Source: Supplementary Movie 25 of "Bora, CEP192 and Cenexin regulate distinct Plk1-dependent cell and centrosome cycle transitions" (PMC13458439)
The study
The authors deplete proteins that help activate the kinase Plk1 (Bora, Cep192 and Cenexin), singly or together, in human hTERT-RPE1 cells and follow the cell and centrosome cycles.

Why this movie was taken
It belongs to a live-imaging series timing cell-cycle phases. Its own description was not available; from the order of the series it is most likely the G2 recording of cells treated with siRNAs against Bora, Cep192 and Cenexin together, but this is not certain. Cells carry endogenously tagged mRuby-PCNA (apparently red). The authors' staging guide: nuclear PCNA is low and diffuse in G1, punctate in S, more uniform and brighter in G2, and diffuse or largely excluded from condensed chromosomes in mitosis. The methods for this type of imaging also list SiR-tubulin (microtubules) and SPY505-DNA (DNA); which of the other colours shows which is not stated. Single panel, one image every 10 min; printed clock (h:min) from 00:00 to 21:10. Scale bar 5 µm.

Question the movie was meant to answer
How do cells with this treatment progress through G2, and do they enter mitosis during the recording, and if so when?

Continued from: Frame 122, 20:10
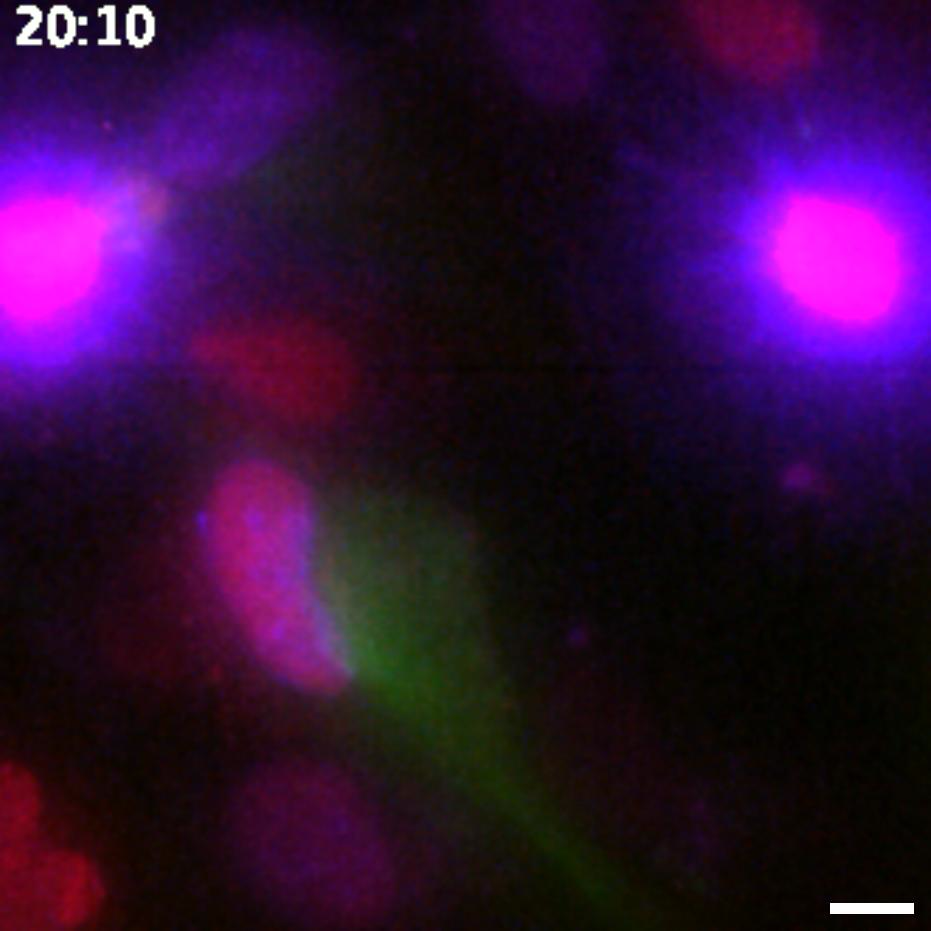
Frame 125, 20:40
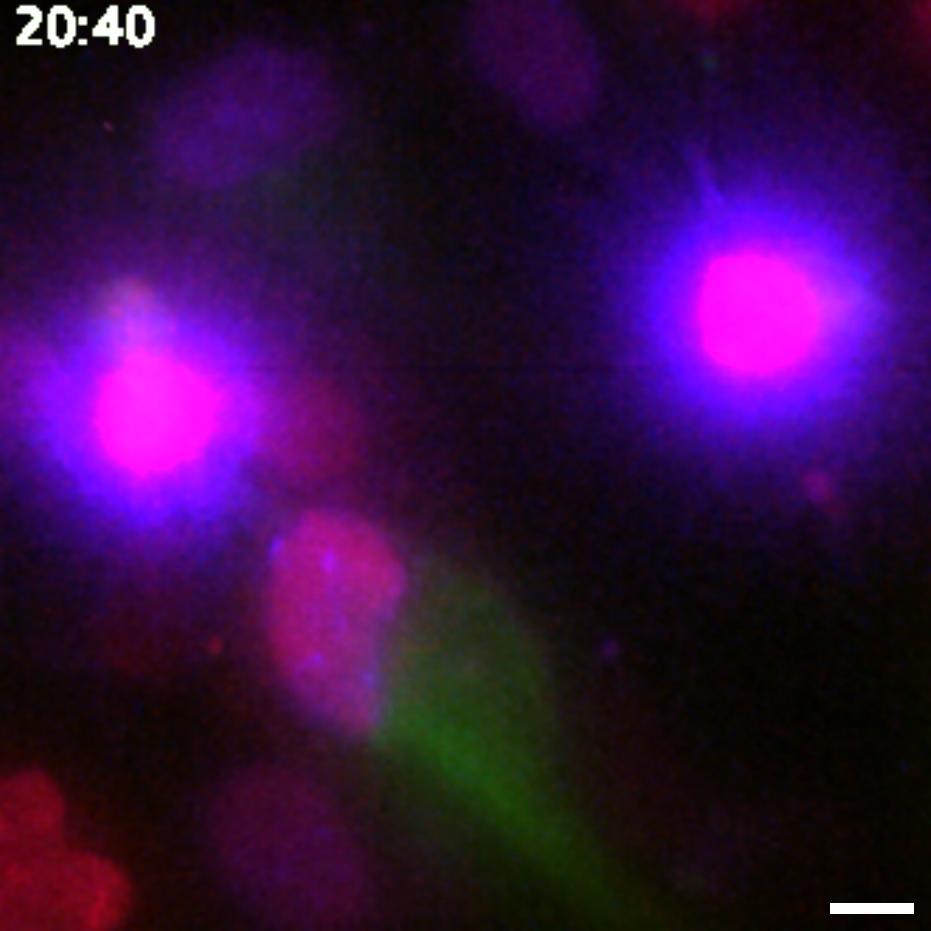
The tracked cell is still in G2, now 20 h 10 min to 20 h 30 min after its last replication foci disappeared, and it keeps migrating the way its reversed polarity predicts. Its nucleus advances about 4.5 µm toward the thin process, together with the probable microtubule array, so the whole cell is moving. The nucleus also turns by roughly 10–15°, carrying its rim spot with it, and becomes shorter and broader as the bend relaxes further, probably as cytoskeletal squeezing eases. It is not rounding for mitosis: PCNA stays nuclear, without clear foci, and the interphase array persists.

The PCNA-only nucleus now follows in much the same direction, although glare hides its texture.

Both saturated bodies stay compact and undivided. One slides about 11 µm while its protrusion swings round; the other wanders back and forth with a thin spike, perhaps a tether. Loose, dying cells still fit best.

The lobed nucleus keeps its separate lobes, so its cause remains open.

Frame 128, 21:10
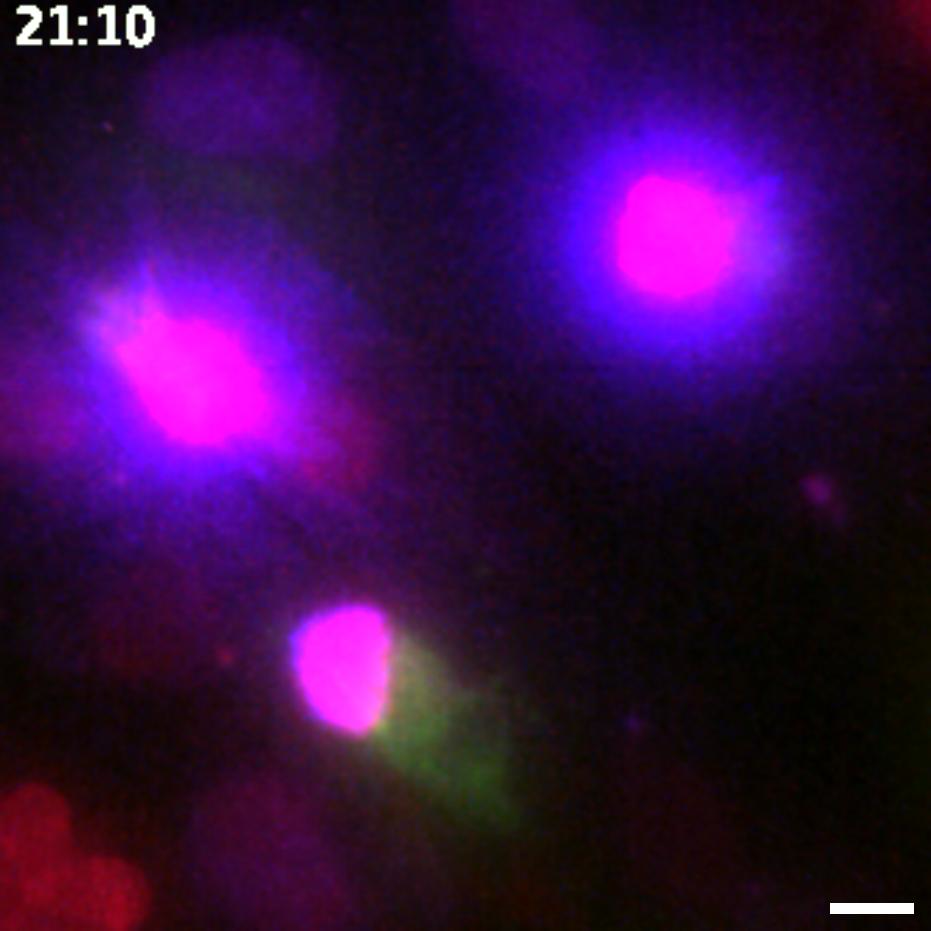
The tracked cell does not enter mitosis; it appears to die from G2, probably by apoptosis. At 20:50 its nucleus is still oval and intact, but by 21:00 it has shrunk, with bright, uneven clumps in the probable DNA signal. By 21:10 it is a smooth, saturated mass with about half its former area. The long process retracts alongside, and the probable microtubule signal collapses into a short stump and a dense patch against one flank of the nuclear mass, consistent with cytoskeletal collapse.

Mitotic chromosomes would largely exclude PCNA, which would spread through a rounded cell. Here PCNA stays packed with the DNA, though saturation hides detail, and the microtubule signal stays to one side rather than forming a spindle. Abortive mitosis between frames cannot be fully excluded.

This cell therefore spent over 20 h in G2 without visibly dividing. Accumulated damage or loss of survival signals may have killed it; siRNA or light toxicity could contribute. Its end state resembles the saturated bodies, which strengthens the view that they are dead or dying cells.

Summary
Cells copy their DNA in S phase, with PCNA marking the replication forks, then normally build up Plk1 and cyclin B–Cdk1 activity in G2 until they enter mitosis. Here one RPE1 cell finished replicating: its last large PCNA focus faded at 00:10–00:30. Its nucleus then stayed intact, PCNA-rich and free of lasting foci for over 20 h, against about four hours in a cell from the same paper's control-siRNA recording. The cell remained active. Its nucleus turned at 05:10–06:30, and it migrated along a microtubule array in one direction from about 11:00 and in the other from about 19:00. The nucleus became sharply bent by 18:20, while a microtubule bundle crossed its waist, and relaxed by 19:30 as that bundle went. Between 20:50 and 21:00 it shrank and its chromatin clumped; by 21:10 it was a compact saturated mass beside a retracted process. This is probably apoptosis. A different cell, already mitotic early in the movie, divided into two at 00:10–00:30. A second cell probably entered G2 at about 02:40 and left view undivided after 08:10.

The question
The movie answers this partly. The tracked cell exits S at 00:10–00:30 and is still in G2 at 07:20, 10:50, 18:20 and 20:50, without rounding, a visible spindle or chromosomes that exclude PCNA. It therefore spends at least 20 h 20 min in G2, and its collapse at 21:00–21:10 looks like death, although a brief abortive mitosis between frames cannot be fully excluded. Division is not blocked in every cell: one neighbour shows two spindle poles at 00:10, separated chromosomes at 00:20 and daughter nuclei with a probable midbody at 00:30. It had passed G2 before recording began, so its G2 length is unknown. In other work, Plk1 inhibition delayed mitotic entry in RPE1 cells by about 4–6 h, and at high doses only about 8% entered at all [PMC11962124]. The long arrest fits a block from too little active Plk1, but one fully timed cell, an uncertain treatment and no Plk1 or Cdk1 readout cannot establish that cause.

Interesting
First, the cell probably died from G2 (20:50–21:10). Prolonged arrest may sensitise cells to apoptosis, or siRNA or light toxicity may have killed it. I am fairly confident of death, but not of its cause. A caspase reporter, caspase inhibition, siRNA-resistant rescue and lower light doses would test this.

Second, the cell migrated and apparently reversed polarity twice while arrested, which suggests that the block spares motility. Where it can be resolved between about 04:00 and 19:30, the cell shows one microtubule focus beside its nucleus, probably the centrosome. In the control recording, two foci stand on opposite sides of the nucleus 20 min before the spindle appears. The centrosomes here may therefore never have separated, as weak Plk1 would predict, but two close centrosomes or a faint second focus could be missed. A centriole marker would test this.

Third, the nucleus bent over nearly two hours. A microtubule bundle ran across its waist to the focus on the far flank at 17:50–18:30, and the bend relaxed as the bundle disappeared. Cytoskeletal pressure is therefore a good explanation, and repeated strain might damage DNA; a folded or tilted nucleus could look similar. I am moderately confident of real bending and unsure of any damage. Three-dimensional imaging, cytoskeletal inhibitors and a 53BP1 reporter would test both.

